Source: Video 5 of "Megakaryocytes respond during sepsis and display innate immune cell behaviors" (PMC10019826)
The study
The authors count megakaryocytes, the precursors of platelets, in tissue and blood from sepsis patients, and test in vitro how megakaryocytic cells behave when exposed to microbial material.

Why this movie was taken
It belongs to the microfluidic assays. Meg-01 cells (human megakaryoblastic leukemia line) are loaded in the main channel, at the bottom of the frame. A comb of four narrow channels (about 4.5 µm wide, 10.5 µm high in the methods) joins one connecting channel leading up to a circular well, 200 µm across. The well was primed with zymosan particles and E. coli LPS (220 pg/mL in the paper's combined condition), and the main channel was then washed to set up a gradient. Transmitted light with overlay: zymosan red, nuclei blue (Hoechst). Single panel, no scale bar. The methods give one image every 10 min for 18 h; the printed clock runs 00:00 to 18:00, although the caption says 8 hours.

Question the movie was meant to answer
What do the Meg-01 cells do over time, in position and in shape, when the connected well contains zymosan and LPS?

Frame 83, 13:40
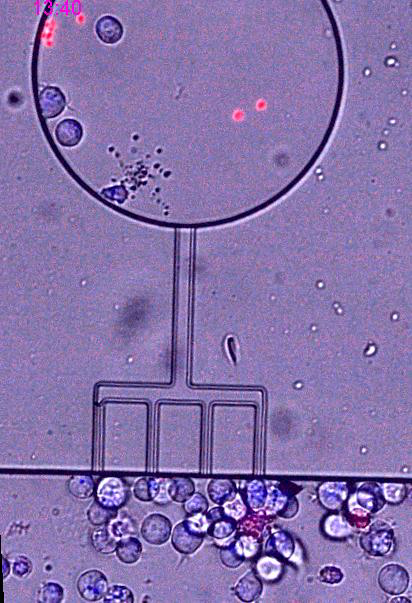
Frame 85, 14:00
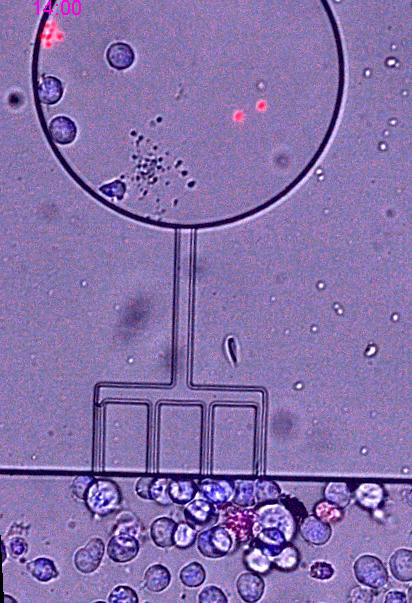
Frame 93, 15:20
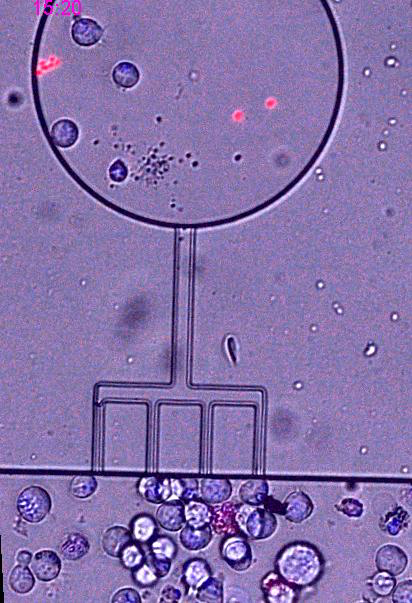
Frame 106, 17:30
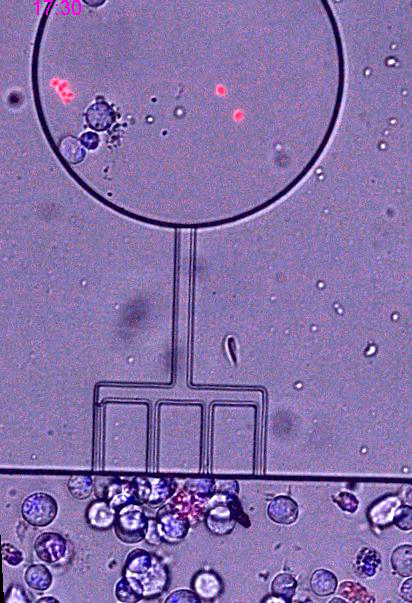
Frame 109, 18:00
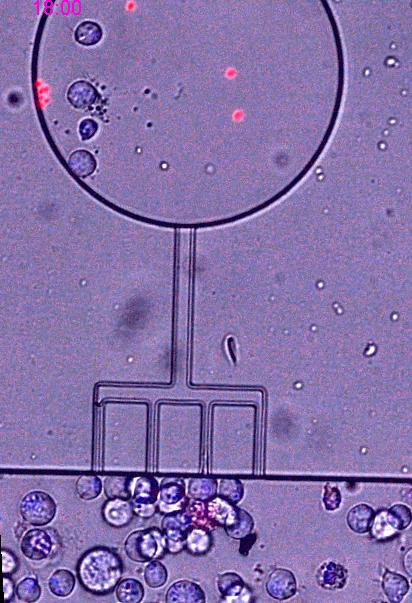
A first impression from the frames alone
The long-stationary bead cloud comes loose and collapses toward a neighbouring live cell. Seen: the fragment core stays nearly in place for hours. After the bud-bearing cell comes alongside at 17:20, the core, remnant and outlying beads shift tens of micrometres to it within about 10 to 20 min. Beads that had entered the connecting channel are gone at 17:30, and a few former dark beads now look like bright rings, consistent with lifting out of the focal plane. The zymosan aggregate and the adjacent wall cell barely move at that step. Inference: the beads may be a mechanically linked network that a second cell detaches and reels in, a possible scavenging or adhesive handling behaviour.

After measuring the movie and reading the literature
Dead cell's fragments gather onto a neighbouring cell
In one event, the scattered fragments of a dead megakaryocyte-line cell stayed put for hours and were then drawn onto a neighbouring living cell within about 20 minutes of that cell reaching them, as if the fragments were still linked.

This is one event in one movie. Strand staining, faster imaging and a repeat are missing, so what links the fragments and what moved them is untested.

A Meg-01 cell in the zymosan/LPS well broke up between about 12:30 and 13:40, leaving a dense remnant and a spray of dark beads. Until 17:10 the core moved 0-2.8 um per frame, while loose zymosan in the same well wandered 12.7 um rms per frame. Most beads were therefore held, to the floor or to one another.

A living cell approached with fine protrusions towards the spray. At 17:20 it was in contact, and the core, remnant and outlet beads had moved 9-13 um and two far beads 15-18 um. At 17:30 the core lay against the cell and the channel was empty of beads. Without pairing any bead, the median bead-to-cell distance fell 48.6, 35.1, 22.3 um over frames 104-106, and beads beyond 40 um fell 26, 15, 5. Gathered beads stayed beside the cell to the end.

Several results narrow the claim. The cloud's own spread did not shrink, so the core moved largely as a block and 'collapse' overstates it. Detected beads fell from 39 to 21, so some were hidden or out of focus. Two beads barely moved at the first step. Displacement rises with distance strongly only in the second step (r=0.92, n=8), where some pairings are guessed; in the first it is 0.46 (n=10).

A general current is unlikely: over the first step loose zymosan moved away from the cell, and over the second a floating ring moved the opposite way. Device and stuck zymosan were stable. A short jet from the outlet is not excluded.

The observation is confirmed; the interpretation is partly supported. Linked fragments gathered after contact is the best reading. Active pulling and recoil triggered by contact would look alike at ten-minute steps. Engulfment is not shown, so 'scavenging' is only a suggestion. Five other movies show no comparable contact; in Video_6.avi a similar cloud without another live cell in the well dispersed.

The paper's caption notes 'connecting' particles, not the gathering, and Figures 3, 5 and 6 do not show it. Nearest is macrophages grabbing anchored apoptotic strands (PMC12528690); bead strings are known from dying monocytes (PMC4490561). What remains new is the cell type and the gathering of much of a web at once, in a single case.

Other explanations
(1) Recoil of a stretched web once an anchor fails, with the cell as trigger or sticky landing site: about 30%. For: strand-like rows reach the outlet. Against: pieces end at the cell, not at the old core, and the core does not tighten.
(2) Short local flow from the outlet: about 15%. For: channel beads enter the well and the core moves partly as a block. Against: loose zymosan and a floating ring go other ways, far beads move left. Not excluded at 10-min intervals.
(3) Brownian motion after unsticking: about 5%. It may explain two new bright rings, not the common direction of the core.
(4) Coincidence of contact and detachment: about 10%; n=1.
(5) Stage or focus artefact: <2%; device and stuck zymosan are stable.
Separate question, what links the pieces: membrane strings (PMC4490561), anchored footprint strands (PMC12528690), or extracellular chromatin, which this paper reports from Meg-01 cells (Figure 5). The movie cannot separate these.

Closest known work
Nearest, PMC12528690 (opened): dying adherent cells leave anchored strands that round into about 2 um vesicles, and macrophages are seen 'grabbing' strands and engulfing the vesicles. Same: a live cell meets anchored apoptotic beads. Different: professional phagocyte, isolated footprint, uptake shown.
PMC4490561 (opened): monocyte beads-on-a-string protrusions shed as 1-4 um bodies. Same: bead size and linked look. Different: no gathering by a second cell in the passages read.
PMC5712531, PMC10837083 (abstracts only): non-professional efferocytosis is well known.
Left as new: one instance in which a megakaryocyte-line cell, not a macrophage, ends up with most of a sister cell's scattered fragments at once. Nothing equal in checks, which search only open PMC titles and abstracts.

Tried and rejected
Similarity fits ran to the scale limit and did no better than mirrored controls: discarded. The translation fit there is weak at 104->105 (0.31 against 0.25-0.28) and fails at 105->106. First Video_6 comparison locked on static pattern: discarded. The rerun finds the main jump, but in Video_6 also gives low-score steps up to 12.5 um as the cloud disperses, so that comparison rests on the images. Self-contraction of the cloud was tested and not supported. Main-channel debris could not be scored. Strands were not searched for in the pixels.

